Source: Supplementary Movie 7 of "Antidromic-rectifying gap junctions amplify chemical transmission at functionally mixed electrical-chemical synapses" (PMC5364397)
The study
The authors record from and genetically alter the AVA premotor interneurons and the A-type cholinergic motor neurons they contact through chemical synapses and gap junctions. They test what each kind of connection does in signalling and in the escape response to touch.

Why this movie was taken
It is one of a set showing single worms of different genotypes given a mechanical touch on the head (called nose touch in the caption). This worm has the deletion allele lgc-46(ok2949) and carries a transgene expressing wild-type LGC-46, a ligand-gated ion channel subunit, under its native promoter. The assay used L4-stage worms touched with a platinum wire; dorsoventral tail swings during backward movement after the touch were counted. Single greyscale transmitted-light view, with no fluorescence shown; the worm is the dark sinuous body. No scale bar or clock; frame interval not stated, and many frames are repeats.

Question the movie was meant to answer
How does a worm of this genotype move before and after a touch to the head?

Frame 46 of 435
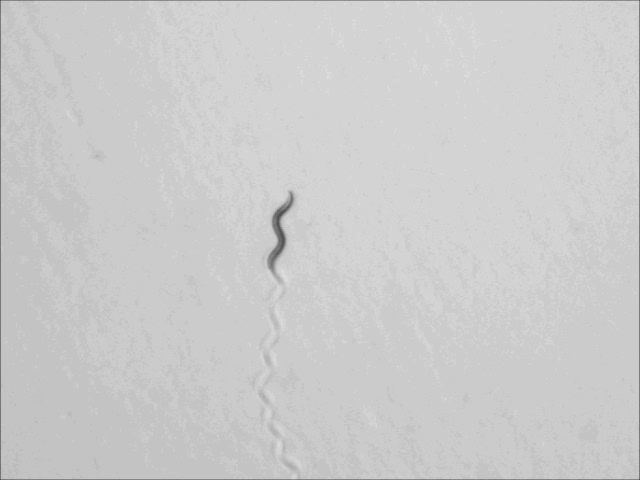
A touch to the head of C. elegans normally triggers escape by reversal. In earlier work, head mechanosensory neurons excite premotor interneurons, chiefly AVA, which drive the A-type cholinergic motor neurons through chemical synapses and gap junctions. A-type neurons contract body-wall muscle while GABAergic neurons relax the opposite side, so bends travel from tail to head and push the worm backward. Forward crawling instead relies on AVB and the B-type motor neurons, with bends running from head to tail. This worm lacks normal endogenous LGC-46 but has the wild-type channel subunit restored under its native promoter, so it tests whether the transgene supports normal escape. If LGC-46 shapes transmission in this circuit, the size and persistence of the reversal should report it.

For now no wire is near the worm, and the forward circuit has probably been in control. Its trunk alternates dorsal and ventral bends along its length, and its slender tail lies in a regular wavy groove, which suggests the head is the leading end. The body continues the groove's rhythm, as expected when each segment follows the one ahead with little slip. One frame cannot show current speed or wave direction, but the groove records sustained, coordinated undulation before the touch.

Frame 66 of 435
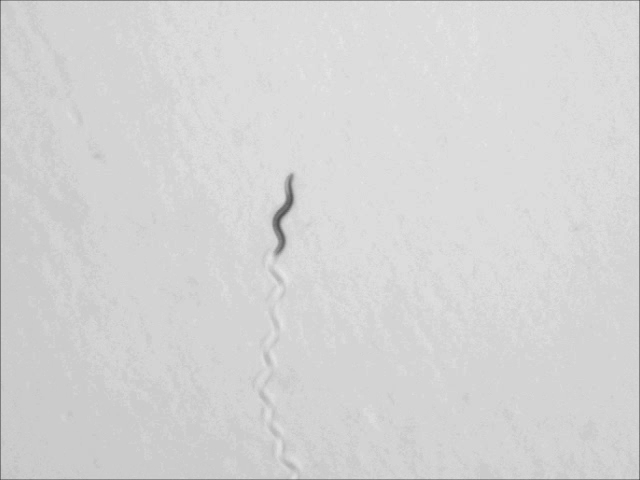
The worm is crawling forward under its own drive, which confirms the head-tail assignment that the groove only suggested. It advances roughly a sixth of a body length, head first, and the tail vacates a fresh stretch of groove behind it. The mid-body bends stay almost fixed on the agar while the body slides through them, so relative to the animal each bend travels from head toward tail, with little slip. This is the direction expected when B-type motor neurons, supported by AVB, dominate. In other work, stretch feedback passes each bend to the next segment back.

The head supplies the new bends: its tip was hooked to one side, then straightened and now leans slightly the other way, as head motor neurons probably shift contraction between dorsal and ventral muscle. No wire has appeared and no reversal occurs, so this is the baseline: forward movement is coordinated in the rescued animal, but its escape pathway is still untested.

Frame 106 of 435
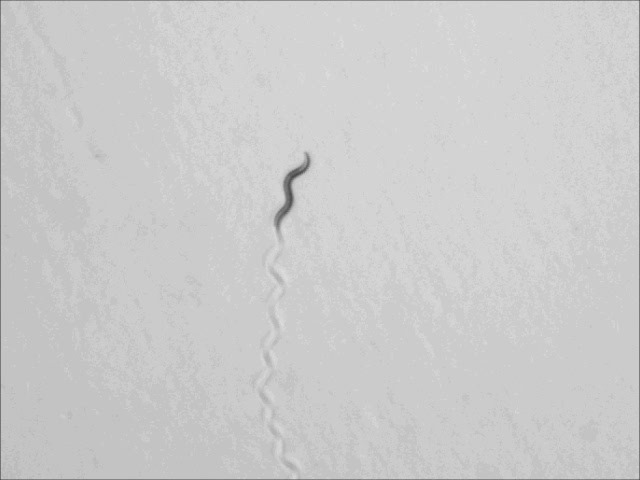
The worm is still in forward crawling, and its head has completed most of a new side-to-side cycle. The head bends strongly toward one side, then by the current frame the tip hooks back the opposite way, so a fresh bend forms just behind the nose. Head motor neurons have probably switched contraction from one set of dorsal or ventral muscles to the opposing set.

The bend that lay just behind the head now sits at mid-body, and the former mid-body bend has reached the tail, both almost unmoved on the agar while the animal advances about a third of a body length. This shows the head-to-tail wave passing through the whole trunk without dying out. The newest head swing is wider than the bends behind it, so the worm's path veers slightly to that side. This is probably ordinary steering: no wire is visible, and the worm neither stops nor backs up, so the escape circuit remains untested.

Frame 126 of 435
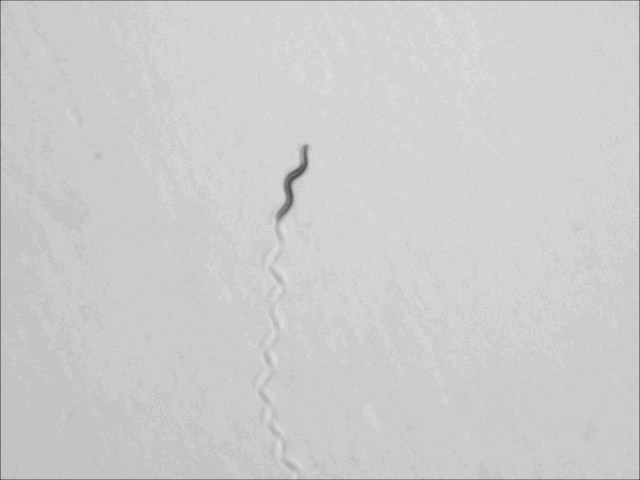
The worm is still in forward crawling but makes less headway, gaining under a tenth of a body length, mostly early in the interval. Its trunk keeps the same dorsal and ventral bends, nearly fixed on the agar, and the tail stays in its groove, so the motor circuit is holding posture rather than reversing.

The head is the most active part. It first extends along the side it had just hooked toward, then, with the trunk nearly stationary, its tip swings back and the sharp bend behind it opens. Head motor neurons have probably begun relaxing the muscles on that side and recruiting the opposing set, while trunk motor neurons hold their bends. In other work, the head can likewise swing partly independently of the trunk.

The pace drops to about a third of that in the preceding crawl, if the images were taken at even intervals. The slowing comes before any wire is in view, so it is probably a brief, spontaneous drop in forward drive. With no backward displacement, nothing here indicates an AVA-driven escape.

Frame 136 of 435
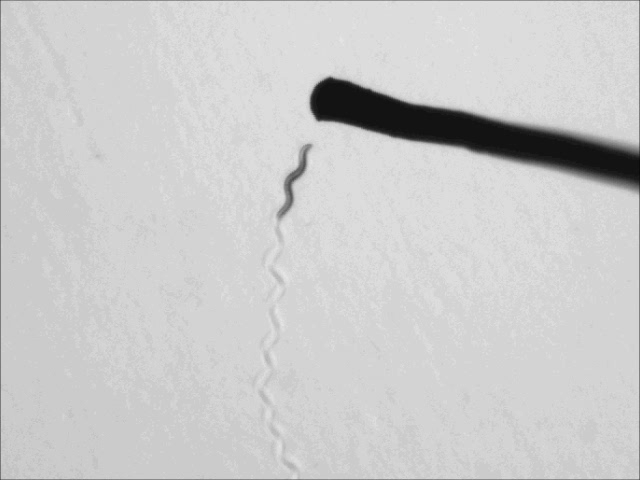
The worm is still in its forward-crawling state as the platinum wire arrives, and its escape circuit shows no sign of engagement. The wire's tip lies just ahead of the head, separated by roughly a third of a body length of bare agar, so no contact is visible. In earlier work, ASH and FLP are the main neurons for nose-touch escape, while ALM and AVM sense gentle touch to the anterior body (PMC3145979). All need mechanical force on the nose or skin, so a wire held at this distance should give them little direct input.

The trunk keeps the same dorsal and ventral bends and the tail edges only slightly forward, continuing the slow spell. The nose, however, has swung over to hook toward the side where the wire lies. This continues the head swing already under way, probably through alternating head motor neurons, and need not be a response to the wire. The posture now is the baseline against which any reversal can be measured.

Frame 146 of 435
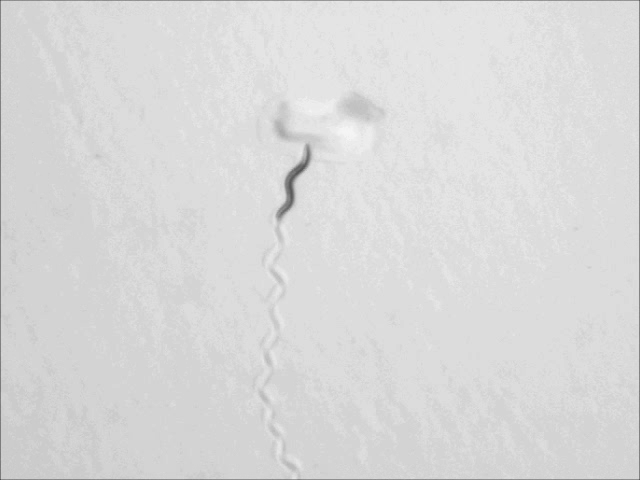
The worm has probably just received its stimulus, but its motor system has not yet produced a clear reversal. The wire has come and gone, leaving a fresh dent in the agar whose near edge meets the nose. The wire was therefore pressed down right at the head, although neither frame shows the contact itself. Known nose-touch neurons such as ASH and FLP could have been excited by direct contact or by the agar deforming under the nose.

The head has lost its hook toward the wire's side, and the tip now points ahead, leaning slightly the other way. That could be an early withdrawal, a passive push, or the next half of the ongoing head swing. The trunk keeps its bends but has slid tail first by about a twenty-fifth of a body length, so forward progress has stopped. This slip may be the first trace of AVA and A-type output, or the wire may simply have nudged the animal; no new bend has yet formed at the tail.

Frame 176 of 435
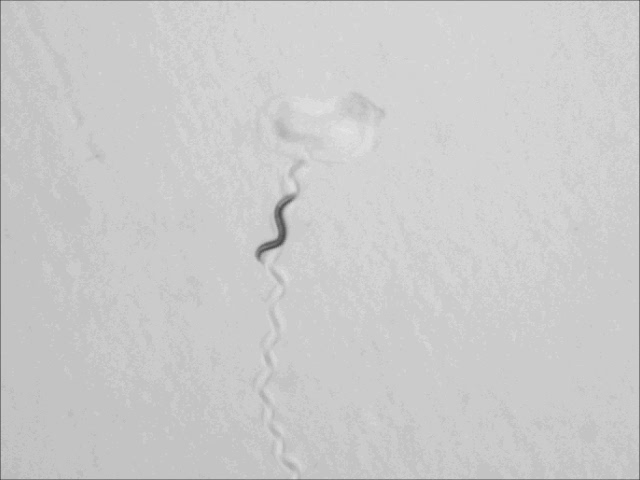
The worm is now in sustained reversal, so the stimulus has engaged its backward circuit. It moves tail first by a little over half a body length, roughly twice the pace of its crawl before the touch, and the nose trails, leaving a fresh wavy groove between itself and the wire's dent. The bend first lying at the tail stays almost fixed on the agar as the body slides back through it, ending up just behind the head. Relative to the animal, the wave therefore runs from tail to head, the direction expected if AVA is driving the A-type motor neurons while the forward B-type drive is suppressed.

The tail now sets the rhythm. It first backs into the old groove, then swings to one side, across to the other and begins to hook back. Its newest bend is deeper than the old groove and leaves it, so the worm is generating new undulation rather than retracing its path. This suggests strong posterior A-type output. The rescued animal can mount a coordinated escape, though judging the transgene's contribution requires comparison with wild-type and mutant worms.

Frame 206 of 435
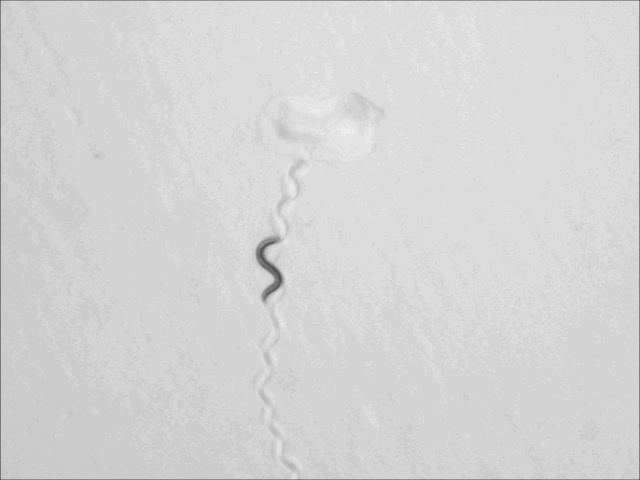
The worm is still in escape reversal, so its backward motor state outlasts the touch. It backs up by about another three-fifths of a body length along its path, with no forward step, at a pace similar to the previous interval. The bend that was forming at the tail stays almost fixed on the agar and now lies just behind the head, still deep, so the tail-to-head wave crosses nearly the whole trunk without fading. Each segment is therefore probably recruiting its A-type motor neurons in turn, with GABAergic neurons relaxing the opposing muscle.

The tail swings across to the other side, then hooks back again, a continued dorsoventral alternation of the kind this assay counts. The whole body is more tightly bent than during forward crawling, consistent with strong A-type drive. The newest bend falls close to the old groove, so the tail's departure from it was brief, and the agar may now help guide its path.

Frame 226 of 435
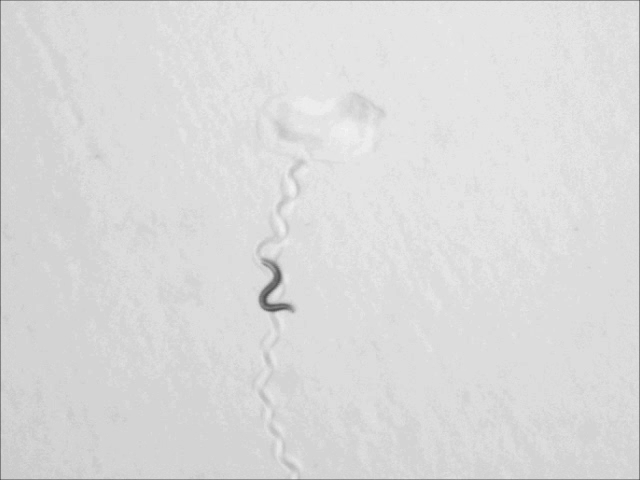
The worm is still reversing, but its tail now makes its deepest bend so far. The body slides back by roughly a third to two-fifths of its length, similar to or slightly slower than before. The former mid-body bend stays almost fixed on the agar and now lies just behind the head, so the tail-to-head wave persists.

The tail hooks across and continues to the same side until it lies nearly crosswise to the old groove, with only its tip starting to turn back. Posterior A-type motor neurons have probably kept muscle on one side contracted for longer before switching sides; which side is dorsal cannot be told here. This weakens my suggestion that the groove guides the tail, and points instead to strong posterior motor drive. The head passively trails through the bends, with no sign yet of a turn or of forward drive returning.

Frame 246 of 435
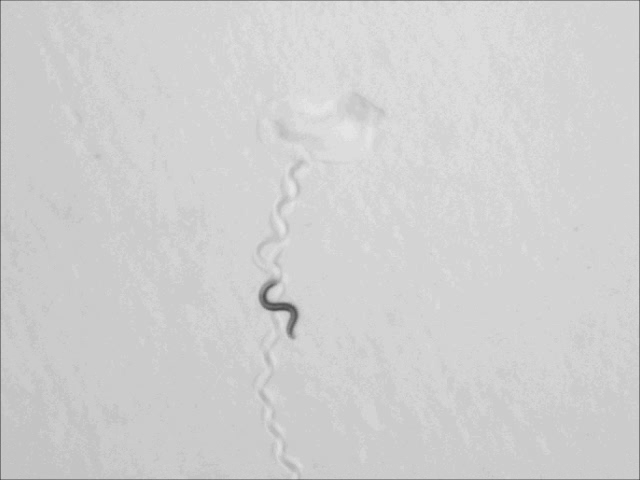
The worm is still in escape reversal, and its posterior motor system has now switched sides to complete the deep tail swing. It backs up by roughly a third of its length, with no forward step. The tail turns from lying crosswise to pointing back along the direction of retreat, and its tip begins to curl the other way. A-type motor neurons on the opposing side have probably taken over, with GABAergic neurons relaxing the muscle that had stayed contracted.

The former tail-end bend stays almost fixed on the agar and now surrounds the head end, while the crosswise stretch occupies the mid-body. Even this exaggerated bend is therefore passed forward undiminished. The tail runs beside the old groove rather than re-entering it, further evidence that internal drive sets its path.

The head follows the bends and leads no turn, and the body covers about as much ground in the second half of the interval as in the first. AVA-dependent drive therefore probably persists.

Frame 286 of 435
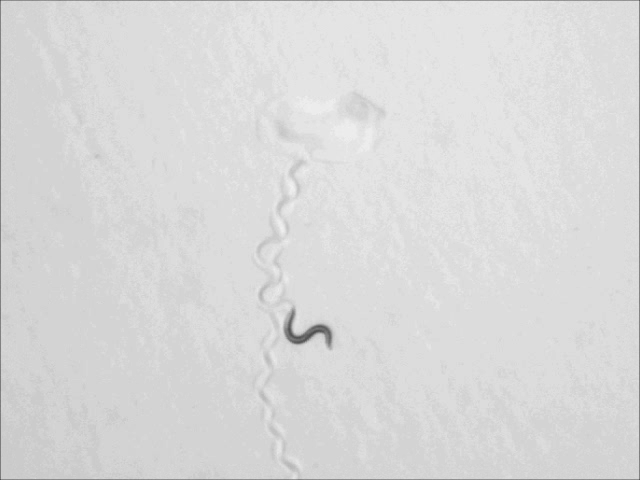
The worm is still in escape reversal, and its posterior motor system completes another swing to one side before beginning the opposite one. The curl starting at the tail tip develops into a deep bend that carries the tail sideways, away from the old groove, and the tip then arches over and hooks back. A-type motor neurons on opposing sides have probably taken over in turn, each switch adding to the dorsoventral tail swings this assay counts.

The worm backs up by roughly three-fifths of its length, at a slightly lower pace than in the previous interval. The deep bend stays nearly fixed on the agar while the body slides through it toward the head, so the tail-to-head wave still propagates fully. The head follows out of the crosswise stretch, leaving it as fresh track.

The retreat now veers off the forward path, probably because bending is stronger on one side: bends to that side turn the body through about 140 degrees, against about 100 degrees to the other. With the tail still leading and no head-led turn, AVA-dependent drive probably persists.

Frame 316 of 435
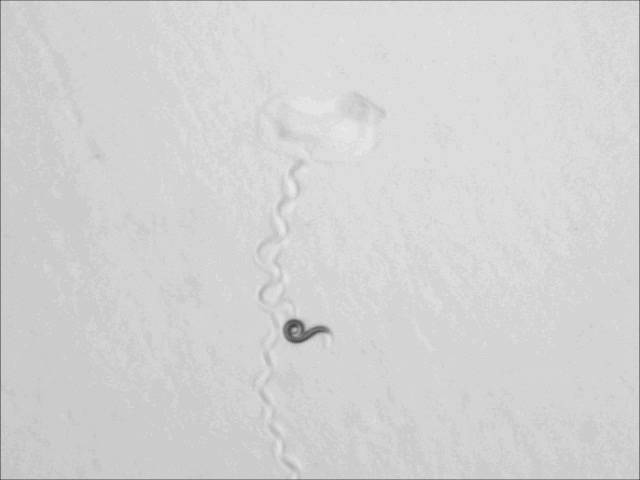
The worm ends its escape reversal and enters an omega-like turn, so its motor system switches from backward drive to head-led forward drive. The head starts first: while the body still backs up by about a tenth of its length and the tail tip starts to turn the other way, the nose already hooks inward, deepening the bend behind it. The two programs therefore overlap briefly rather than following a pause. The head then keeps curling until the front half forms a tight coil. Meanwhile the tail draws forward through the bend it had just made, leaving an empty stretch of track, so the body is following the head into the coil.

AVA and A-type output has probably fallen while AVB and B-type drive returns. In other work, touch-evoked omega turns tend to follow long reversals and bend ventrally, with SMD and RIV neurons implicated in the initial head bend (PMC3614513). If so here, the coil's inner side is ventral, though the anatomy cannot be resolved. The coil builds on the same side as the deeper reversal bends. This rescued worm thus links reversal to a sharp turn; whether it exits in a new direction remains to be seen.

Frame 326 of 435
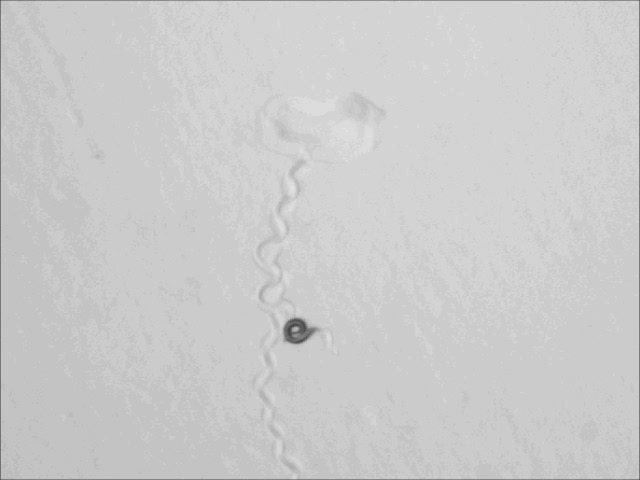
The worm is still in its omega-like turn, now driving forward into the coil, which supports a switch from backward to forward motor output. The tail is drawn in by roughly a seventh of a body length, leaving more of its curved track empty, while the coil stays in almost the same place on the agar. The body is therefore sliding through the tight bend, so relative to the animal that bend moves from head toward tail. AVB and B-type motor neurons are probably passing it back, as in ordinary forward crawling but with far greater curvature.

Nearly the whole trunk is now wound up, with only the tail outside. Contraction on the inner side has probably persisted while muscle on the outer side stays relaxed. The nose cannot be followed clearly among the overlapping turns; a slight point at the coil's outer edge might be the head crossing the body, but no exit or new heading is established yet.

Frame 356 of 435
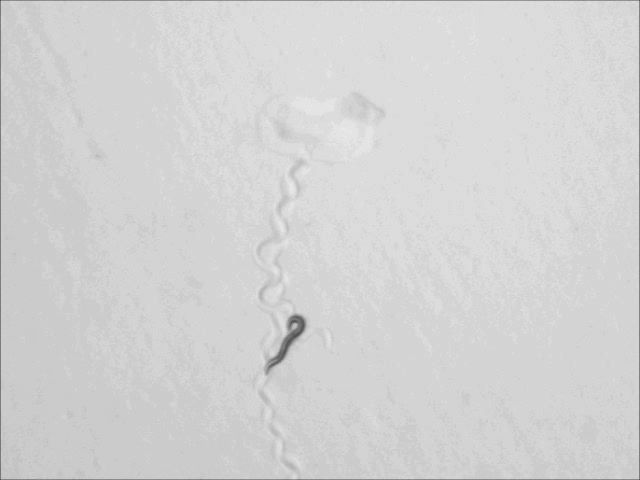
The worm completes its omega-like turn and crawls out of the coil head first, so forward drive now carries it away from the touch. Its head emerges where the slight point had appeared, which supports that tentative reading, while the tail is drawn off its curved track into the coil. To get out, the head crosses over or under the animal's own rear part, so the one-sided bend overshoots the point where the head would merely slide along the body. In other work such overturning coils are called delta turns (PMC5030097), and this turn may lie between the two. The loop stays almost fixed on the agar as the body slides through it, and by the current frame only the rear part of the animal is still hooked around. AVB and B-type motor neurons are therefore probably passing the deep bend toward the tail.

The front half has relaxed into shallow, alternating bends, so head motor neurons have probably resumed ordinary dorsal-ventral switching after the one-sided contraction. The nose reaches the old groove, pointing nearly opposite to the original approach. This rescued worm thus shows a full escape sequence of reversal, sharp turn and redirected forward crawling, although whether it follows the groove remains open.

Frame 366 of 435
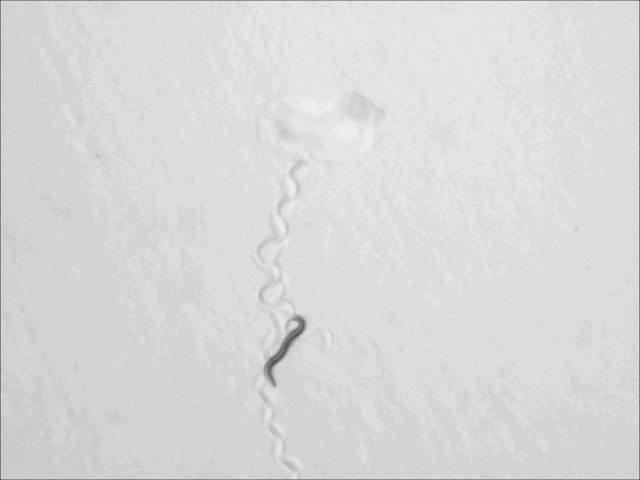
The worm is crawling forward and away from the touch, and its head has resumed making alternating bends after the one-sided turn. The nose advances by roughly a sixth of the body length, then swings to the opposite side, leaving a new bend just behind it. Head motor neurons have probably switched contraction between dorsal and ventral muscles, as in the crawl before the touch.

The remaining hook stays almost fixed on the agar while the tail slides into it, leaving a short pale stretch of empty track inside the loop. The deep turn bend is therefore now confined to the rear of the animal, consistent with AVB and B-type motor neurons passing it tailward.

The nose meets the old groove but bends away where the groove curves to the other side, so the head's own rhythm, rather than the track, is setting the path for now. Nothing suggests a second reversal.

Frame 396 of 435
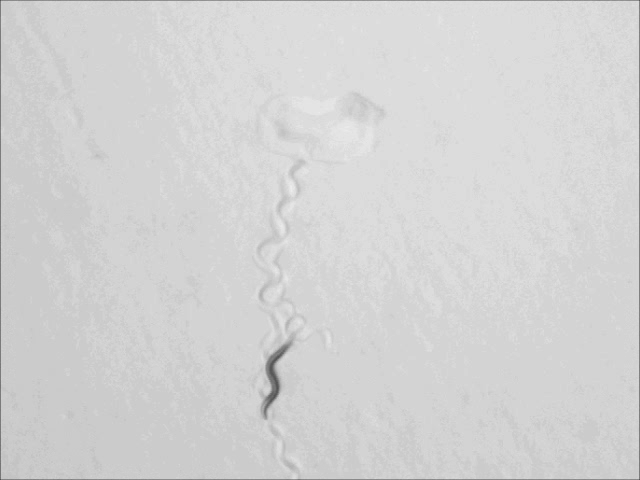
The worm is in ordinary forward crawling again, having fully cleared its omega-like turn. It advances by roughly a third to two-fifths of its length, and the tail slides out of the hook, leaving the loop as empty track. The turn's deep bend has thus travelled the whole trunk and run off the tail, as expected if AVB and B-type motor neurons pass each bend rearward until the one-sided contraction ends.

The head sets a new rhythm behind it: the nose first extends, then swings across to the opposite side, and its tip is now starting to turn back. The bend that lay just behind the head stays nearly fixed on the agar and now sits slightly behind mid-body, so the wave again runs head to tail at an amplitude like that before the touch.

The body bulges opposite to the old groove's curve before the nose meets the groove again, further evidence that internal drive sets the path. The worm keeps heading away from the touch site with no second reversal.

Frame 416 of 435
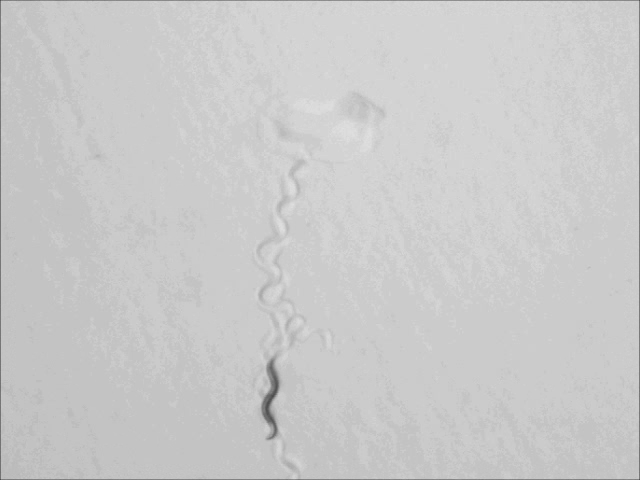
The worm stays in steady forward crawling, with no sign that the escape state is returning. It advances by nearly a third of its length, and the bend that was forming at the head stays almost fixed on the agar and now sits well behind it, while the former mid-body bend lies in the rear third. Each bend still passes tailward at nearly full amplitude, as expected when AVB and B-type motor neurons dominate and AVA-driven A-type output is low.

The pace is over one and a half times that of the steady crawl before the touch, if the images were taken at even intervals. In other work, a mechanical stimulus that evokes escape also leaves the worm in a fast forward run, through FLP-18 neuropeptide signalling (PMC8932558), so some arousal probably persists here.

The head switches side again: the nose swings across and extends into the old groove, then its tip hooks back. Head motor neurons have probably switched contraction between dorsal and ventral muscles. The head briefly lines up with the groove, but the hook is sharper than the groove's curve and takes the nose out of it. The agar may offer some guidance, but the head's own rhythm still appears to dominate.

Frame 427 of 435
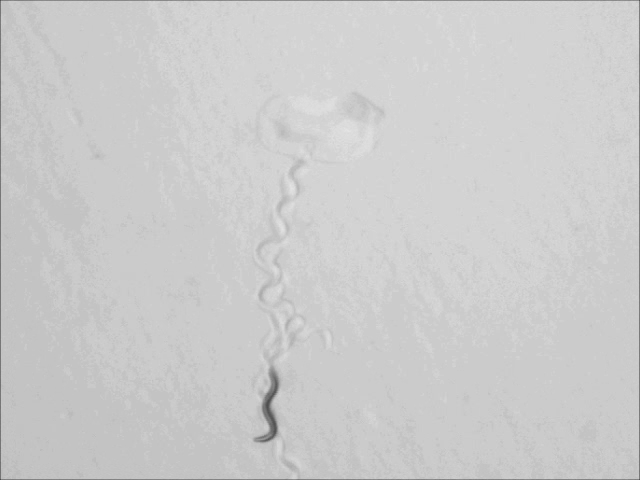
The worm continues forward crawling and deepens the head bend it had just begun, so its head motor neurons have probably held contraction on one side rather than switching. The tail advances by about a tenth of the body length while the nose extends along the hook until the head lies nearly crosswise to the trunk, well outside the old groove. This strengthens the view that the head's own drive, not the track, sets the path.

The trunk's alternating bends stay almost fixed on the agar as the body slides through them, as expected if AVB and B-type motor neurons still pass each bend tailward. The wide head swing could be ordinary steering or the start of a sharper turn. It is not coiling, and the tail has not backed up, so nothing suggests renewed AVA-driven escape. The rescued worm has thus returned to coordinated forward movement after its touch response, but one animal cannot show how much of that depends on the LGC-46 transgene.

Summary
In *C. elegans*, premotor interneurons select the direction of crawling: AVB with B-type motor neurons for forward, AVA with A-type for backward, while GABAergic neurons relax the opposing muscle. This movie shows behaviour only, so neural activity is inferred. From frames 46 to 126 the worm crawls forward, passing bends from head to tail, then slows before any wire is seen. The wire is near the head at frame 136, and by 146 a fresh agar dent meets the nose and the body has slipped slightly backward. By 156–176 the worm is clearly reversing, and it continues to about 296, backing up roughly two and a half body lengths at about twice its earlier forward pace. Bends now travel from tail to head and are deeper than before the touch, especially at 216–286, as expected if A-type drive is strong and persistent. At 296 the nose hooks inward while the body still backs up, and the worm then coils into an omega-like turn in which the head crosses its own body. It emerges by 356, nearly opposite its original heading, and clears the loop by 396. From then to 427 it crawls forward with regular bends, over one and a half times as fast as before the touch, without another reversal.

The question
The movie answers this clearly for one animal, except that no frame shows the contact itself. Before the touch, this worm crawls forward with coordinated, regular bends (46–126). Afterwards it makes a long, smooth reversal (146–296) with seven or eight alternating tail bends, about four full dorsoventral cycles. It then makes an omega-like turn (296–356) and crawls away forward (366–427). A worm with this genotype can therefore perform the full escape sequence. The companion movies, one worm each, fit a rescue: the wild-type worm backs up about two body lengths and coils, and the rescued ok2900 worm does much the same, while the untransformed ok2949 and ok2900 mutants back up less than one body length and resume forward crawling without a coil. Single animals cannot establish this; it needs counts from many. Distinct images are evenly spaced in the file, so relative pace can be compared if recording was regular, but the unknown interval prevents measurement of absolute speed or latency.

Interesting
The reversal bends are lopsided, about 140 degrees to one side and 100 to the other, and the retreat veers off the old path (216–286). The wild-type worm also bends lopsidedly and veers, so uneven transgene expression is not needed to explain it. Dorsal and ventral A-type output may be unequal. Here the deeper bends and the coil share a side, but in the wild-type worm they appear to be on opposite sides, so the bias probably does not choose the turn. The asymmetry is certain here; its cause is a guess. Calcium imaging of DA and VA neurons in worms with known dorsal side, across genotypes, would test it.

The tail leaves its existing groove and makes new bends (166–176, 216–286). Posterior motor neurons may generate rhythm without needing the track, as A-type neurons can oscillate without premotor input (PMC5780044). I am moderately confident that internal drive outweighs the groove. Comparing tail bending on smooth and grooved agar, with AVA ablated or intact, would test this.

The long reversal leads into a coil that starts before backing ends, then a fast forward run (286–427). In other work, omega turns follow longer reversals (PMC3614513), and FLP-18 raises forward speed after a stimulus (PMC8932558). Falling AVA drive may release the turn circuit. The mutants' short reversals, without a coil or faster crawling afterwards, suggest that turn and arousal depend on how strongly the backward circuit was engaged, but this is speculative. Imaging AVA with SMD and RIV, and shortening reversals by optogenetic AVA inhibition, would test it.

